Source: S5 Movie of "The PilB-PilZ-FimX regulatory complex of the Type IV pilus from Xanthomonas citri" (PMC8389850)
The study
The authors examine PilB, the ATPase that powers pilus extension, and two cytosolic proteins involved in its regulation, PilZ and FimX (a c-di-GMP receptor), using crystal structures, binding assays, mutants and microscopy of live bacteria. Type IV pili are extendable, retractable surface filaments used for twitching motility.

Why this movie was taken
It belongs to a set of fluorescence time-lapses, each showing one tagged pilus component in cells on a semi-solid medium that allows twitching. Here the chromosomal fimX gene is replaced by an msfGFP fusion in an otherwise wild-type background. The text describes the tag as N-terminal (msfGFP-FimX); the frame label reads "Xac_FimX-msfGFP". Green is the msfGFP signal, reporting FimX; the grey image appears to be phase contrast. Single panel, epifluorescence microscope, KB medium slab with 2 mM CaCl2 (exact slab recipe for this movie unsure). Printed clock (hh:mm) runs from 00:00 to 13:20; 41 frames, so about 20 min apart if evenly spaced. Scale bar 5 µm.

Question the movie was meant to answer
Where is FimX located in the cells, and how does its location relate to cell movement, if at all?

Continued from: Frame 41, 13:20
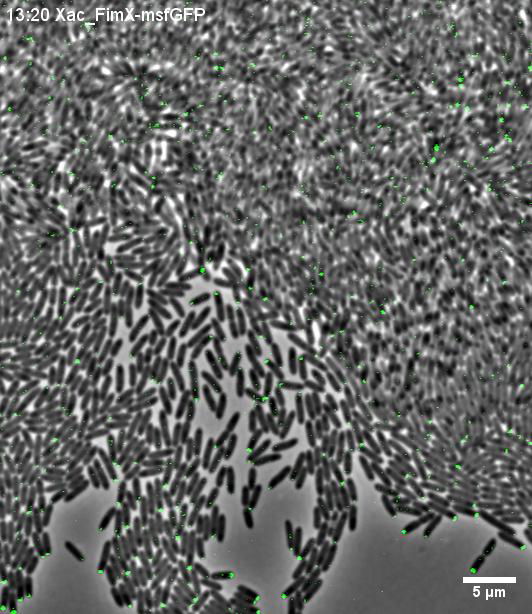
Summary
*Xanthomonas citri* crawls by twitching. PilB extends type IV pili, and pilus retraction then pulls the cell forward. FimX binds PilZ, which binds PilB, so it could link c-di-GMP to pilus building.

At 00:00 only the colony margin is in view, already with FimX foci at or near its exposed cell ends. By 04:20 aligned packs lead the spread, many of their rods with one focus at the outward pole. Two fingers emerge by 06:00 and fuse by 06:40. A new second finger grows from the row beside them and begins merging with the first at 07:20, while a flank pack becomes a third. From 09:00 packs form, turn and rejoin, and some rods separate. A detached pack at 10:20 advances at 11:00. Two packs join into one front by 12:00, which surges at 12:20 and turns at 12:40. By 13:20 a loose stream of rods lies behind two converging fronts.

Pilus pulling at the edge probably drives this, with growth supplying cells; the crowded interior probably tilts or layers, since short, dark profiles persist in sharp images (10:40, 11:20), though focus changes blur its extent.

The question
The movie answers location fairly clearly for edge cells: FimX gathers in a focus, usually at one pole, facing outward (04:20, 07:20, 12:00). Interior foci are sparser, mostly weaker and often hard to assign to a cell.

The relation to movement is answered partly. FimX usually marks the pole toward which leaders move, including turning fronts (12:40), the detached pack (10:20 to 11:00) and the lone flank rod (12:00 to 13:20). This agrees with *Pseudomonas aeruginosa*, where FimX sat at the leading pole in 78% of moving cells (PMC5595344). It does not predict speed: leaders with bright foci stalled (11:40), and some displaced rods had no obvious focus (09:00, 12:00). Pili are unseen, frames are 20 minutes apart, and there is no mutant comparison, so cause remains untested.

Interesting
1. Bright foci favour edge cells over crowded interior cells: detected foci are roughly twice as dense in the outermost 1.5 µm at 07:20, with a smaller difference at 12:00. Contact or low motility may disperse FimX, perhaps through c-di-GMP. Moderately sure of the pattern, but layering, focus and display contrast could exaggerate it, and signal dips across the whole field at times (07:40). Test: confocal quantification of total and polar FimX alongside a c-di-GMP reporter.

2. Foci persist in stalled leaders that later move, such as the main tongue's projection (11:40 to 12:20). Polar FimX may mark readiness, with attachment, retraction or neighbours limiting speed. In *P. aeruginosa*, by contrast, most stationary cells carried FimX at both poles (PMC5595344), so these leaders may be paused only briefly between frames. Fairly sure for the front as a group, less for individual cells. Test: label pili and image FimX every few seconds in tracked cells.

3. The lone flank rod lengthens from about 2.4 µm at 12:00 to about 4 µm at 13:20, when it is pinched at mid-length with one bright focus at its outer end. It is probably dividing, so one daughter may inherit the focus, and pole age could help set polarity. Fairly sure of the division, low confidence in inheritance, since separation is not seen. Test: track lineages and pole age through division, timing when the other daughter gains a focus.

